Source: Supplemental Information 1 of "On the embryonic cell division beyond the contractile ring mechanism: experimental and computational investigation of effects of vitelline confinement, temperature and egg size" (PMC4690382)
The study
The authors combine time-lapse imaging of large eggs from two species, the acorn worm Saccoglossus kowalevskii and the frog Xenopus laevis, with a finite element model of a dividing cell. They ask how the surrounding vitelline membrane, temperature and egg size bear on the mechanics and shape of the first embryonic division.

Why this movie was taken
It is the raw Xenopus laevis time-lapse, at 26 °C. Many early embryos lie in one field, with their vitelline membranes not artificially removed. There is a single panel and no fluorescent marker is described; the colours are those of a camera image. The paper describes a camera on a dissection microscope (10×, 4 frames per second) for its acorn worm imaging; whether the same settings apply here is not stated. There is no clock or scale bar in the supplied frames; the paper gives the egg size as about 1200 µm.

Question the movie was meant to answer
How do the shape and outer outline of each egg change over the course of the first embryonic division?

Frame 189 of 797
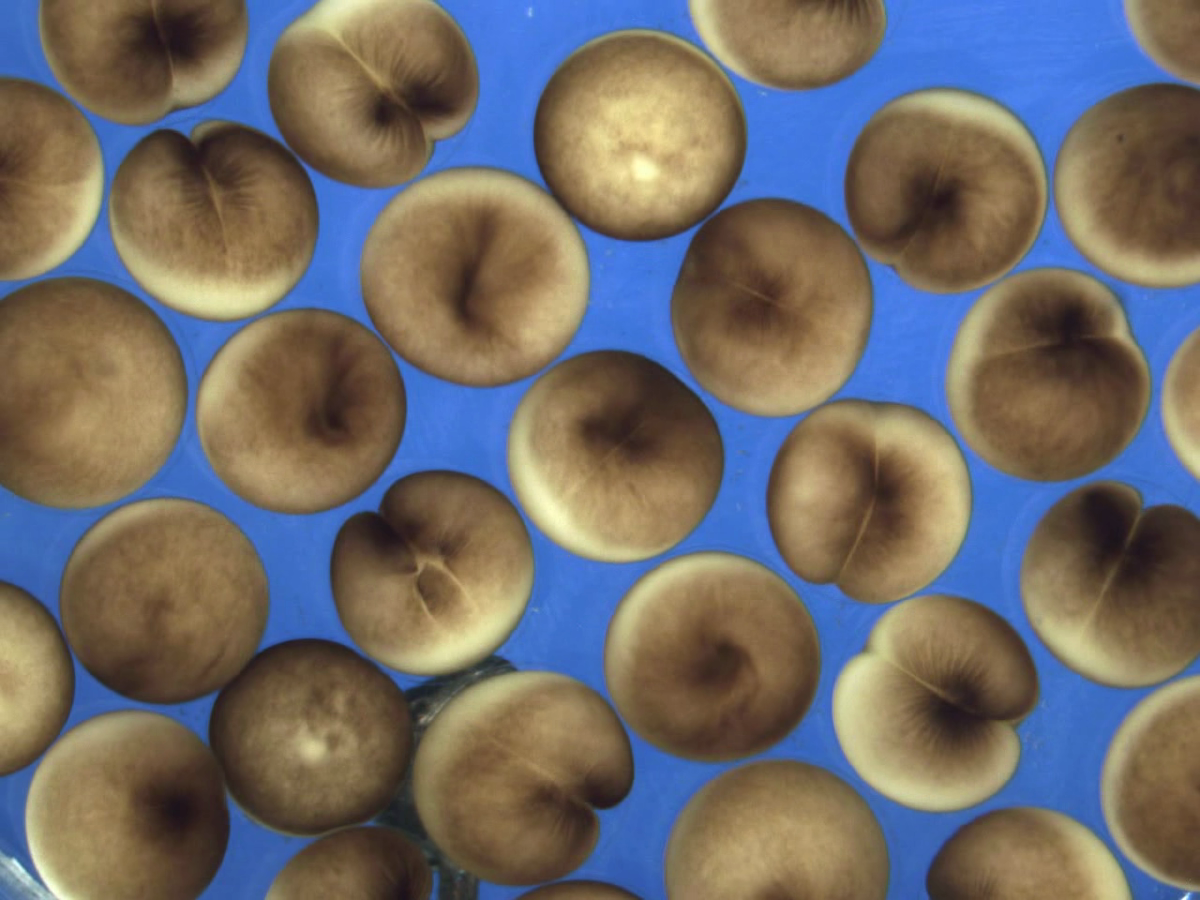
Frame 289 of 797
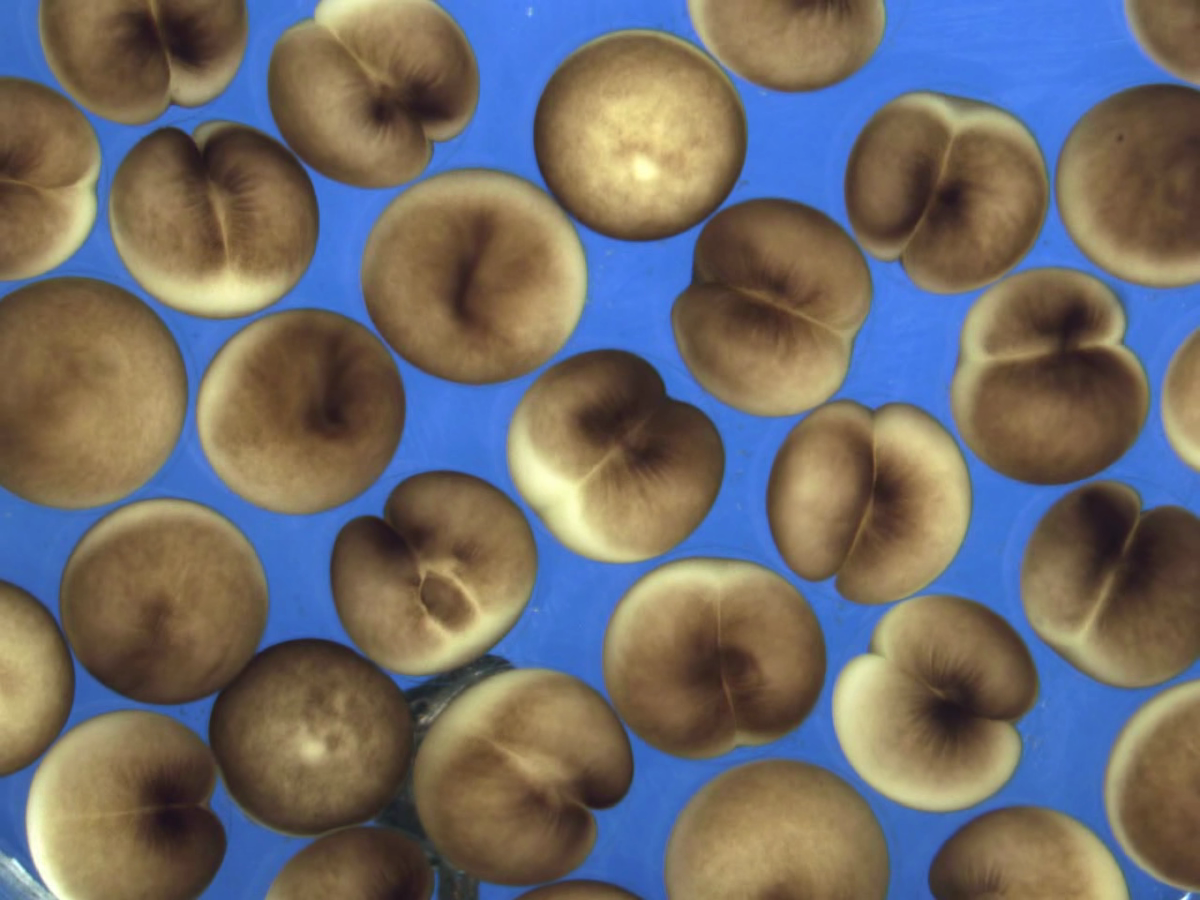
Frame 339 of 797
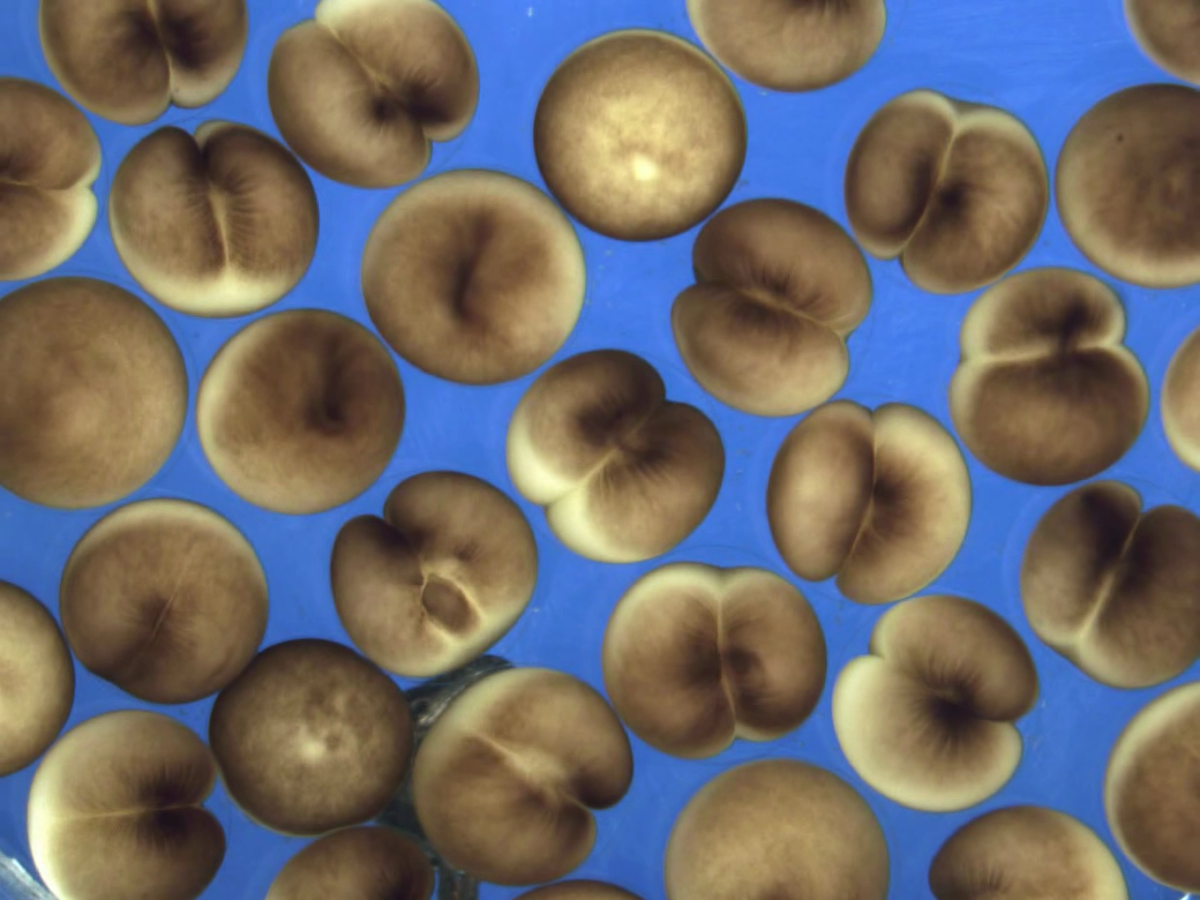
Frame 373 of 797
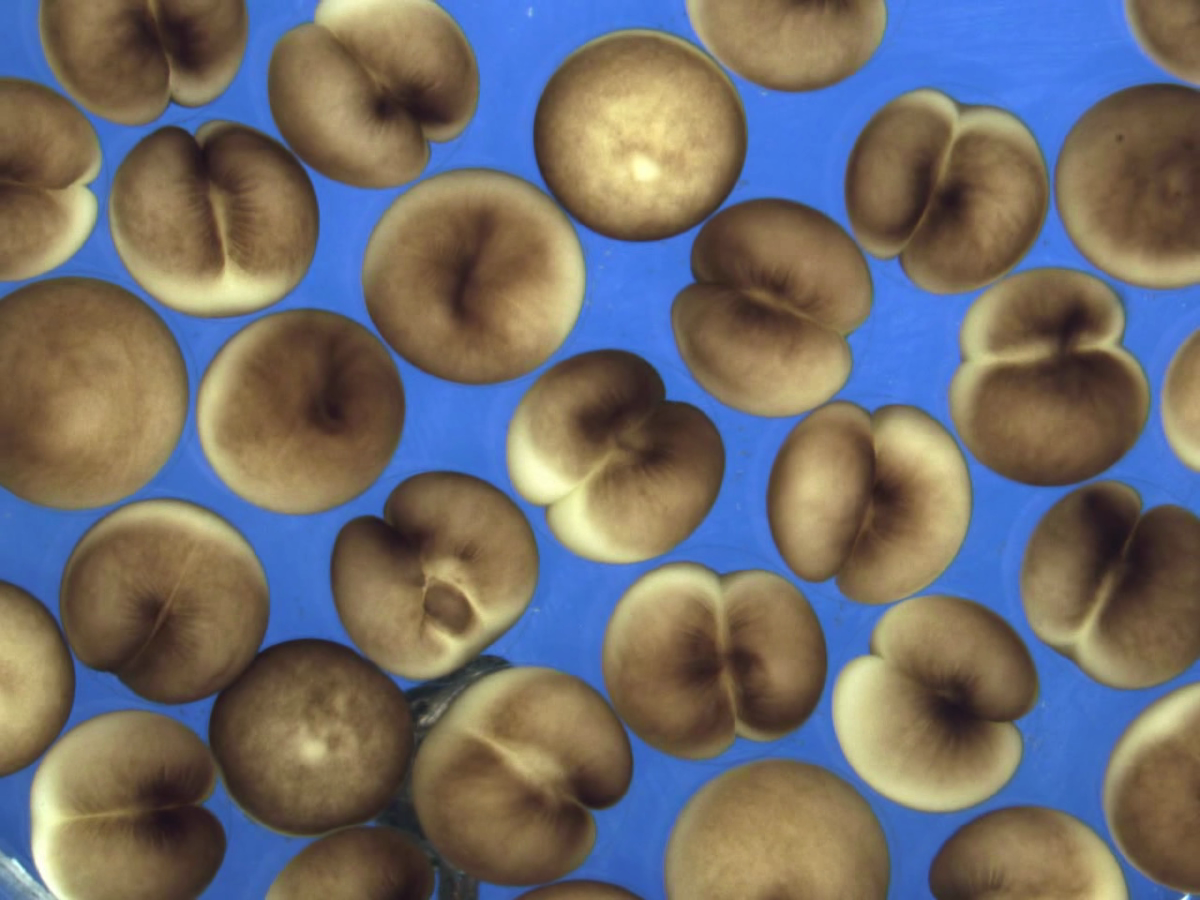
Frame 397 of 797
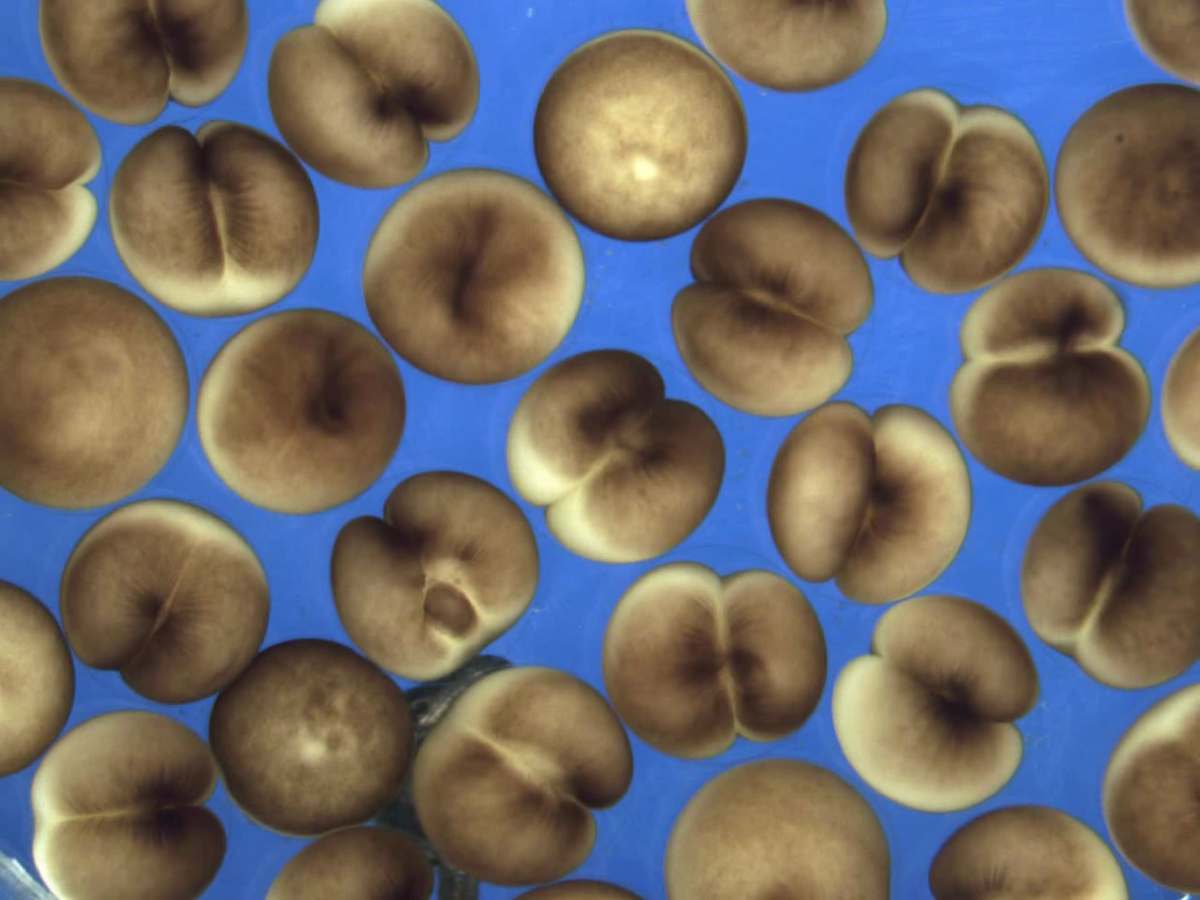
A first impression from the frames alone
A furrow splits around pigmented cortex and isolates a rounded lobe, with a smaller pale bulge beyond it. Seen: two pale branches enclose pigmented surface (around frames 133-296). The island becomes smooth and round by about frames 523-581. From about frame 592 the close-ups show a brown lobe with a separate pale bulge on its outer side, and both persist to the end. The notes mention the lobe but not the paired pale bulge. Established: extra asters, as in polyspermy, can induce extra furrows in frog eggs. Inference: two furrow branches may rejoin and pinch off a fragment without a spindle of its own, or the pigmented and yolky parts may separate into two protrusions. The lobe does not divide or regress over about 200 frames, which argues against a transient wrinkle.

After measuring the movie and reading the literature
Forked furrow carves a small lobe off egg
In 1 of the 19 frog eggs seen to divide in this dish, the first division furrow forks and its two arms carve out a rounded, pigmented knob, roughly 1-2% of the egg's volume, that lasts to the end of the film, while the pale bulge beside it shrinks away and is not shown to be a second body.

What the film cannot show comes first. The lobe's underside is hidden and nothing is labelled, so neither full separation nor the cause of the fork has been tested, and there is no second frog movie in which to look for a repeat.

What is seen: of 19 eggs that are two-celled by frame 753, one has a forked first furrow. Its two arms run on either side of a patch of pigmented surface. A brightness profile across the patch has two pale ridges about 40 px apart, strong at frame 189, whereas the same measurement across ordinary furrows gives at most one in 5 of 5. Against 540 random lines on neighbouring eggs the ridges stand out from frame 21, but not at frames 1 or 11, so the idea that the spot was already scarred before the furrow arrived is not supported.

The enclosed patch becomes a lobe. Its outline grows until about frames 253-293 and then holds near 2000 px. It rounds from an axis ratio near 1.5 to between 1.06 and 1.37, then settles at 1.30-1.38, so rounding is partial. By the end it forms part of the outer contour, notched from both blastomeres, with pale strands still at its inner tip. It is about 62 by 45 px in an egg 205 px wide, some 1.4% of the volume if it is a spheroid (inference).

The paired pale bulge is not confirmed. The pale strip is the lobe's own unpigmented end together with the vegetal tip of the neighbouring blastomere; the first part is lost from view by frame 701, and the bright area falls to zero by frame 717, partly because the reference brightens.

That the lobe does not divide says nothing: none of the 19 eggs has a visible second furrow at frame 753, and only two have a clear one by frame 797.

Cause is open between a chance or local fork and an extra aster from a second sperm. The two near-equal blastomeres and very small third piece make the second less comfortable, not excluded.

The source paper does not mention or show this egg in the passages and figures examined. Abnormal furrows in polyspermic Xenopus are in print, as are branching furrows that meet and cut off portions of multinucleate Dictyostelium. What remains is one clear, unlabelled record of a known kind of abnormal cleavage.

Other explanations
1. Extra aster from a second sperm (about 0.4). For: abnormal furrows in polyspermic Xenopus are in print. Against: two near-equal blastomeres and a third piece of only about 1.4%. No label, so not excluded.
2. Surface fold over one blastomere (about 0.2 as a reading of the lobe). For: no side view, strands at the inner tip. Against: ridges on both sides, closed outline, part of the outer contour from about frame 681 on.
3. Pigmented and yolky parts separating as paired protrusions (about 0.05). Against: one continuous pale strip that goes from view.
4. Imaging artefact (below 0.02). The exposure change between frames 73 and 91 does not move the ridges.
5. The first reader's argument from lack of division is rejected: of the 19 two-celled eggs, none has a visible second furrow at frame 753 and only 2 have a clear one by 797; the forked egg's own two blastomeres have none. The movie cannot tell a nucleated lobe from a nucleus-free one. Lack of regression to frame 797 is a fair point.

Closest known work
Nearest in the same organism: PMC7876547 (opened), Xenopus eggs scored 90 min after insemination, with a still of a polyspermic embryo with abnormal cleavage furrows. Same: abnormal early furrows in Xenopus. Differs: no time course and, in the text read, no fork enclosing pigment and no lobe; its figure was not viewed.
Nearest in geometry: PMC9016623 (opened), multinucleate Dictyostelium whose furrows branch around asters, meet, fuse and separate cell portions. Differs: organism, many nuclei.
PMC7349700 (opened): unilateral furrows join to cut off portions; anucleate portions were retracted and reunited. Here the lobe is not retracted within the film.
PMC10875028 (opened by keyword): mammalian fragmentation, little relevant text returned.
PMC13640693, PMC7759381: abstracts only.
Classical work on furrows in polyspermic frog eggs was recalled but not found in ten searches, so it is only a lead and may well contain this.
Left as new: a continuous record of one forked first furrow in a frog egg enclosing a pigmented lobe.

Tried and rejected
Fork marks in frame 1 as evidence for a pre-existing lesion: rejected against 540 null lines. Watershed outline after frame 517: leaked, replaced by ellipse fits. First control lines missed the furrows, redrawn. Other suspected forks: the upper-middle egg has stress folds but one furrow; the lower-right edge eggs have ordinary furrows. Non-division as evidence about the lobe: rejected.

